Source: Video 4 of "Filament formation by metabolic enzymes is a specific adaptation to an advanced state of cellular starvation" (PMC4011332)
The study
The authors use live imaging, mutants and purified protein to study how glutamine synthetase (Gln1), an essential metabolic enzyme, is organised in Saccharomyces cerevisiae cells when nutrients run out and when they return.

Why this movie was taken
It is one of two movies with the same caption (Videos 3 and 4) following starved cells after food is given back. Cells express Gln1 tagged with mCherry, so brightness shows where Gln1 is; the bright rods at the start are Gln1 filaments. Cells were washed twice with water and kept 4 h in phosphate-citrate buffer of pH 6 without nutrients, to induce filaments. Glucose (2%) was then added, and this is time 0. Single greyscale fluorescence panel of a group of cells; the methods say images are generally deconvolved maximum projections of at least 20 images. The printed clock runs from 5 to 185 min, about 3 min per frame if evenly spaced. No scale bar is visible.

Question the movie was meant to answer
What happens to the Gln1 signal and to the cells after glucose is given back, and when?

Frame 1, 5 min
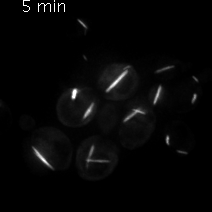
Glutamine synthetase, Gln1, makes glutamine from glutamate and ammonia at the cost of ATP, so budding yeast needs it to assimilate nitrogen. In fed cells it is normally spread through the cytosol, and from other work its working form is a decamer of two stacked rings. Starvation without glucose starves the plasma membrane proton pump of ATP, so in acidic buffer the cytosol acidifies. This probably favours stacking of the decamers into filaments, in which the enzyme is reported to be inactive (PMC13142944). Returned glucose brings cytosolic pH back to neutral in about 2 min in other work (PMC8641951), so the movie asks how quickly the filaments then give up their subunits, and whether the cells resume growth.

Five minutes after refeeding, Gln1 is still in its starved arrangement: most cells hold one to three straight, stiff rods, some spanning about half the cell, over a faint cytosolic haze. Much of the enzyme is therefore assembled, though a soluble pool remains. The rods' varying thickness suggests laterally bundled filaments, and the short, very bright one may be a thick bundle or a rod tilted in the projection. The faint upper-right cell tapers to a small knob, probably a bud begun before starvation and halted. The other cells look unbudded, as expected of arrested cells, and one frame cannot show whether disassembly has begun.

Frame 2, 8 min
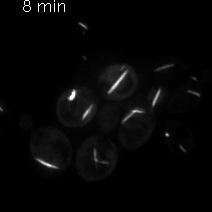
Three minutes on, most filamentous Gln1 remains assembled, but the thinner assemblies are probably already losing subunits. The total rod signal is roughly a sixth lower, and the joined pair in the bottom cell has lost about half of its signal, with both arms dimmer and one shorter. Tilt would shorten an arm but should not dim both, so early subunit loss is the better reading.

The large bundles mainly move. In the large cell at the lower left, the long rod has swung round to lie along the cell edge, slightly curved, as a stiff bundle would if pressed between the cortex and an organelle, probably the vacuole. In a cell at the opposite side of the group, one short rod has shrunk to a bright dot, most simply because it now points along the viewing axis; a neighbouring cell's short rod now looks longer. Apparent length in these projections is therefore a poor measure of disassembly. Cytosolic Gln1 shows no clear rise, and no new bud has appeared.

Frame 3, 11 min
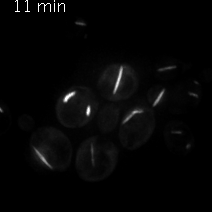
Gln1 filaments are probably beginning to give up subunits, starting with the thinnest, while thick bundles persist. In the bottom cell the joined pair is reduced to one thin, fainter rod. This favours the early subunit loss raised at 8 min, although the missing arm could have swung into line with the other. The small second rod in the upper central cell and the faint isolated one above the group are also no longer seen, and the long rod at the lower left is dimmer. A thin bundle has fewer subunits to lose, so it should vanish first if recovering pH and ATP weaken stacking everywhere.

The thick bundles still mainly reorient. The brightest now lies longer and bent along the cortex, so it is a thick bundle that was partly tilted before, and its partner has shortened while brightening, as tilting would produce. Cytosolic Gln1 has risen little, if at all, so most filamentous enzyme remains assembled. No bud is evident.

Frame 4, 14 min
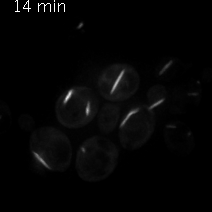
Gln1 filaments are now losing subunits more clearly, and the loss reaches the thick bundles: the total rod signal is about half of what it was at 5 min. In the bottom cell, the thin rod that spanned much of the cell is reduced to a small speck near the cortex. The speck is about as bright as the rod was, so part of the shortening may be tilt, but little assembled enzyme is left there. The bundles in the upper central cell and the cell to its left keep much of their length but are dimmer, as if filaments were being lost along their sides as well as at their ends. Bleaching cannot explain this alone, because the haze in neighbouring cells without rods has dimmed only slightly.

That haze has not risen, so released decamers do not yet show in the cytosol. Surviving rods still swing: the rod of the small cell beside the right-hand cell now lies at its edge, with one end reaching the contact between the two, and the kinked bundle in the right-hand cell has partly straightened, so it remains stiff. No new bud is evident.

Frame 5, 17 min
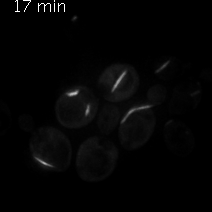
Gln1 filaments keep shedding subunits, and the bottom cell goes from a clear rod to only diffuse enzyme: its last cortical speck is gone. The rods in the two faint right-edge cells have also dimmed or vanished, although the upper-right cell keeps a distinct one. In the upper central cell, the rod is slightly shorter and dimmer, while the surrounding cytosol shows no clear gain.

Thick bundles survive and still swing: the brightest has turned to follow the cortex, and the lower-left one has turned and bowed without further clear dimming. The rod of the small cell beside the right-hand cell has left it. The kinked bundle of the right-hand cell now seems to continue into a second arm that ends at the contact between the two cells. The right-hand cell's rod signal holds up better than that of other large cells, as it would if it had gained the missing rod. This rod may therefore have passed from one cell to the other, which would require the small cell to be a bud or daughter with its neck still open. No neck is resolved, so overlap in the projection remains possible. No new bud is evident.

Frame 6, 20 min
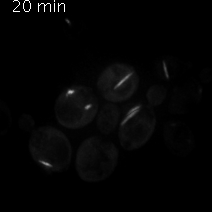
Gln1 filaments continue to thin and shorten, and only about a quarter of the rod signal seen at 5 min remains. The lower-left bundle, which has been losing signal since the early frames, has now also lost about a third of its visible length, so subunit loss is likely. The upper central rod keeps nearly its full length but is thinner and dimmer, again suggesting loss along its sides. Rods are almost gone from the two lower right-edge cells, but the upper-right cell still holds a distinct thin rod whose peak has hardly dimmed, so thin rods do not always go first. The bottom cell stays filament-free.

The kinked structure is now a set of close, nearly parallel strands within the right-hand cell, and the small cell beside it holds only diffuse Gln1. The two arms were therefore probably separate rods, one perhaps from the small cell, that have swung alongside each other rather than joined. Movement between optical sections could also duplicate a strand. Both bundles in the left cell look shorter, but their turning makes tilt equally plausible. No new bud is evident.

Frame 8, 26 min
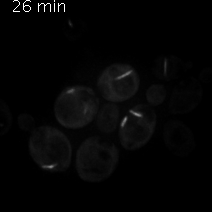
Gln1 bundles are now coming apart even where they were thickest. In the left cell, the compact bundle nearer the cell's middle first faded to a loose streak and is now barely above the haze. Tilt could lengthen and dim it at first, but not explain the continued fading, so subunit loss is likely. Its partner at the cortex is also dimmer. The upper central rod is somewhat shorter.

The soluble signal has risen in most cells, which makes rounded regions of low signal, probably vacuoles, easier to see in the upper central and bottom cells. Release from the bundles would brighten the left cell in this way. However, the bottom cell, filament-free since 17 min, brightens by about as much in the same few minutes, so a change in focus or exposure probably contributes.

The parallel strands opened into a V and then separated into two rods, which supports separate rods that had swung alongside each other, not a lasting join. The lower-left bundle and the thin rod in the upper-right cell persist, so timing still differs between cells. No new bud is evident.

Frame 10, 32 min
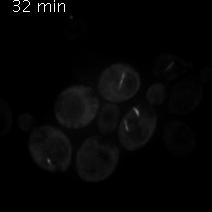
Gln1 disassembly has now run to completion in the left cell, which began with the most rod signal. Its cortical rod swung inward and was still distinct at 29 min, but by 32 min both it and the fading streak are gone. The cytosol there is more even and brighter, by roughly two fifths since 20 min, around a large, dim region, probably the vacuole. A tilted rod would leave a spot, so disassembly is the better explanation. Release should feed the soluble pool, but the brightening alone does not prove it, because the bottom cell, long without rods, has brightened too. The last step took about 3 min or less, perhaps because a bundle already thinned along its sides has few contacts left to hold it.

Elsewhere, the lower-left bundle is now a short, dim remnant, and both separated rods in the right-hand cell are thinner and dimmer. The upper central rod has swung steeply while keeping most of its length but losing signal, again fitting loss along its sides. The upper-right cell's thin rod is fading but still present. No new bud is evident, so filament loss precedes any visible return to division.

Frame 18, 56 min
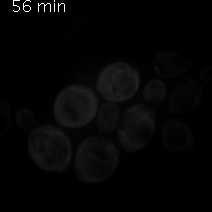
Gln1 has now nearly completed its return from filaments to soluble enzyme. The upper central rod, the lower-left remnant and one rod of the right-hand cell were still distinct at 35 min but gone by 41 min. The other right-hand rod loosened, thinned to a single faint strand at 44 min and disappeared by 47 min, supporting loss along the bundle's sides. No bright spots replaced these rods, so tilt is unlikely. The upper-right cell kept a mobile rod until 47 min, now reduced to a faint speck. Because this rod was thin, thickness alone does not set timing. Cytosolic pH recovers within minutes of refeeding in other work (PMC8641951), so the long spread may lie in the disassembly itself as much as in how fast each cell recovers.

Cytosolic Gln1 is diffuse. It is about 40% brighter than at 5 min in the left cell, which held the most rod signal, but little changed in cells that held little or none, which fits release into the soluble pool. The small cells are growing: the one beside the lower-left cell, which never showed a rod, gained more than a third in projected area between about 29 and 53 min. The large cells gained much less. The upper-right cell's knob is still small, and no new bud is evident.

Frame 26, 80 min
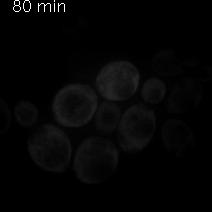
The cells now keep Gln1 soluble and are turning to growth. The last faint speck, in the upper-right cell, persisted to 59 min and was gone by 65 min, and no rod has re-formed in any cell since, so the conditions that favour stacking have probably stayed reversed. Gln1 is diffuse around dim, rounded regions, probably vacuoles, whose outlines keep shifting as these organelles move and remodel.

The upper-right cell's knob, present since 5 min, starts to enlarge once the last speck is gone and by 80 min is a small rounded body at the tapered tip. A bud begun before starvation that now resumes growth explains this best, because it has stayed on the same tip throughout. It holds diffuse Gln1, with no rod seen in it.

The small cell beside the lower-left one has enlarged steadily, by a further third or more in projected area since 56 min; small cells probably must grow before they can enter division. The large cells have barely changed size. The lower-right cell's new bulge is too faint and recent to call.

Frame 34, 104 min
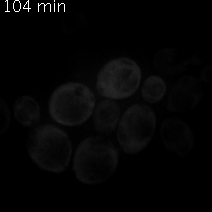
Gln1 stays soluble as the cells continue to grow: no rod re-forms, and the enzyme remains diffuse around dim regions that are probably vacuoles. In the left and upper central cells, small dark patches appear beside the main dim region and shift within minutes, probably vacuole lobes moving or remodelling.

The upper-right cell's bud keeps enlarging and rounds up, joined to the tapered tip by a narrow bridge, the arrangement expected of a bud and its neck. Because the knob was already there at 5 min, this cell is probably completing a division interrupted by starvation rather than starting a new one. The small cell beside the lower-left one has again grown, by roughly a quarter in projected area, while the large cells change little, as expected if small cells must gain volume before dividing.

The upper central cell shows a faint round patch near its edge, clearest at 92–98 min and weaker by 104 min. It could be a young bud overlapping its mother in the projection or a brief local concentration of Gln1; its weak, round signal gives no evidence of a new filament. The lower-right cell's suspected bulge has merged into a smooth, tapered outline, weakening the bud interpretation.

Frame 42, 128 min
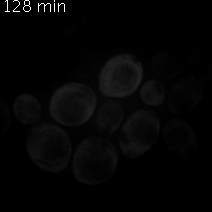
Gln1 stays soluble about an hour after the last speck was lost: no cell re-forms a filament, so the enzyme appears settled in its dispersed state while the remodelling continues in other organelles. In the upper central cell, the uneven dim area with smaller patches beside it changes shape repeatedly, then becomes one broad, rounded region ringed by Gln1. This would fit vacuole lobes merging, although rotation could bring them into line. A curved dark lobe also persists near the edge of the left cell.

The upper-right cell's bud grows further and develops a dim interior, probably its own vacuole. A gap now shows between it and the tip it grew from, so the daughter has probably separated, although both are faint and a thin neck could lie out of focus. The small cell beside the lower-left one gains only slightly more size, so its growth is slower here. The upper central and right-hand cells move apart, perhaps because growing neighbours push them, though drift or rotation could do the same. The upper central cell's new edge notch is too recent to call a bud site, so no new bud is confirmed.

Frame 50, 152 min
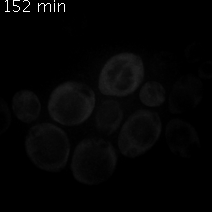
Gln1 remains soluble while the vacuoles keep remodelling. In the upper central cell, the broad region that looked like a merged vacuole is crossed by a faint streak from about 131 min, distinct by 137 min and still present at 152 min. The streak is no brighter than the surrounding cytosol and bends with the dark areas, so it is most simply a thin layer of Gln1-containing cytosol between two vacuole lobes; a very thin filament cannot be strictly excluded. The lobe merging suggested at 128 min was therefore brief, or only an effect of overlap.

That cell's edge notch deepens at 137 min, stays for several minutes, then fades into a smooth outline. It was probably a small organelle near the cortex; whether it marks a future bud site cannot be told from its shape. In the left cell, the curved lobe becomes a compact dark patch, as a mobile vacuole lobe might. The small cell beside the lower-left one gains slightly more size, so growth remains slow. The upper-right cell's daughter has enlarged again and moved further from its mother, which fits a separated cell, while the mother's own signal fades, probably as it leaves focus. No new bud is evident.

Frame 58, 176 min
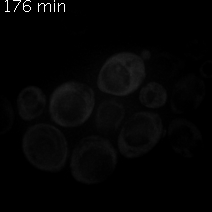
The upper central cell has now begun a bud, the first seen to start after refeeding; the upper-right cell's bud was already there at 5 min. A faint bump appears at its outer edge by 161 min, is distinct by 164 min, and enlarges steadily in the same place to a small round body by 176 min. That persistence and growth fit polarised secretion building a bud better than a passing neighbour, although the neck is not resolved. It rises close to where the edge notch lay until about 146 min, so the notch may have been an organelle near the future bud site, though chance is possible. Gln1 fills the bud diffusely, so the daughter probably receives soluble enzyme from its mother. Budding starts about two hours after this cell lost its rod, so disassembly alone does not set its timing; rebuilding biomass probably takes longer.

Between 167 and 176 min, the mother's vacuole becomes one large region away from the bud, leaving Gln1-rich cytosol on the bud side. The internal streak is lost in this rearrangement, supporting cytosol between lobes over a filament. The right-hand cell shows a tiny edge body, too faint to call a second new bud.

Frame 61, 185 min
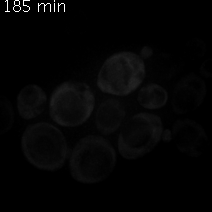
A second cell now appears to have started a new bud, so the return to division is spreading through the group. The tiny body at the edge of the right-hand cell, too faint to call at 176 min, is distinct by 182 min and still present, slightly larger, at 185 min. It most simply belongs to that cell, although it sits close to the lower-right neighbour and no neck is resolved. The upper central cell's bud is slightly larger, as expected if secretion remains polarised there. Both buds hold diffuse Gln1, and each followed its likely mother's rod loss by two hours or more. A faint signal between the lower-left and bottom cells is too weak to call a bud.

No filament has re-formed. The upper central cell's large vacuolar region again looks divided, with a faint streak beside it, so the single region at 176 min was temporary. The streak resembles the earlier one and is probably cytosol between lobes.

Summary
Gln1 makes glutamine using ATP. In starved, acidified yeast it assembles into filaments reported to be inactive (PMC13142944). Five minutes after glucose return, most cells held stiff rods over a faint soluble pool. The rods swung and bent within the cells, then thinned, shortened and vanished cell by cell. Total rod signal halved by about 14 min and fell to a quarter by 20 min. The bottom cell was clear by 17 min, the left cell by 32 min and most others by 41–47 min; a last speck in the upper-right cell was gone by 65 min. Gln1 then stayed diffuse around dim, shifting regions, probably vacuoles, and no rod re-formed. Recovering ATP and cytosolic pH probably loosened decamer stacking, but neither was measured. Small cells were growing before 56 min, while large cells changed less. The upper-right cell already carried a small bud at 5 min, which grew from about 65 min and probably separated by about 120 min. The upper central cell began a new bud at about 161–164 min, and the right-hand cell probably did so by 182 min. Gln1-dependent metabolism could thus resume well before new buds form, though enzyme activity was not seen.

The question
The movie answers clearly for where Gln1 goes and when: rods (5 min) are largely lost by 20 min, nearly all by 47 min and gone by 65 min, leaving diffuse Gln1 at 128 and 185 min. Cytosolic signal ended about 40% higher in the left cell, which held most rod signal, and little changed in cells with few or no rods, fitting release of subunits. But cells already without rods also brightened around 20–32 min, so imaging changes contribute, bleaching prevents a full accounting, and degradation is not excluded. It answers partly for the cells: early growth, one resumed bud, one convincing new bud and one probable new bud by 185 min. In the companion movie, a single cell lost its rod by about 25 min and showed a bud by 33–35 min, so the two-hour delay here is not universal. Without an unfed control, it cannot prove that glucose caused the loss, nor that disassembly is needed for growth.

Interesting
1. Neighbouring cells lost their rods up to about 45 min apart, and initial thickness did not fully predict the order. Elsewhere, cytosolic pH returns in about 2 min while CTP synthase filaments take about 30 min or longer (PMC8641951), so disassembly itself may be slow and variable, or cells may differ in pH or ATP recovery. The asynchrony is clear; the cause is a guess. A pH or ATP sensor imaged alongside Gln1 would test it.

2. A rod in the small cell beside the right-hand cell reached the contact between them at 14 min and seemed to be in the larger cell by 17–20 min. It may have crossed an open neck, if the small cell was still a bud. I am only moderately sure, because overlap in projection could mimic it. A membrane or septin marker would test it.

3. The small cell beside the lower-left one never showed a rod, yet more than tripled its projected area without a visible bud. Its haze was dimmer than its neighbours', so it may hold too little Gln1 to assemble, or may stay more alkaline, and it may need to reach a size threshold before budding. Smallness alone is not enough, since the small cell beside the right-hand cell held a bright rod. Its growth is sure; the rest rests on few cells. Bud-scar staining with measurements of Gln1, pH and volume in many cells would test this.

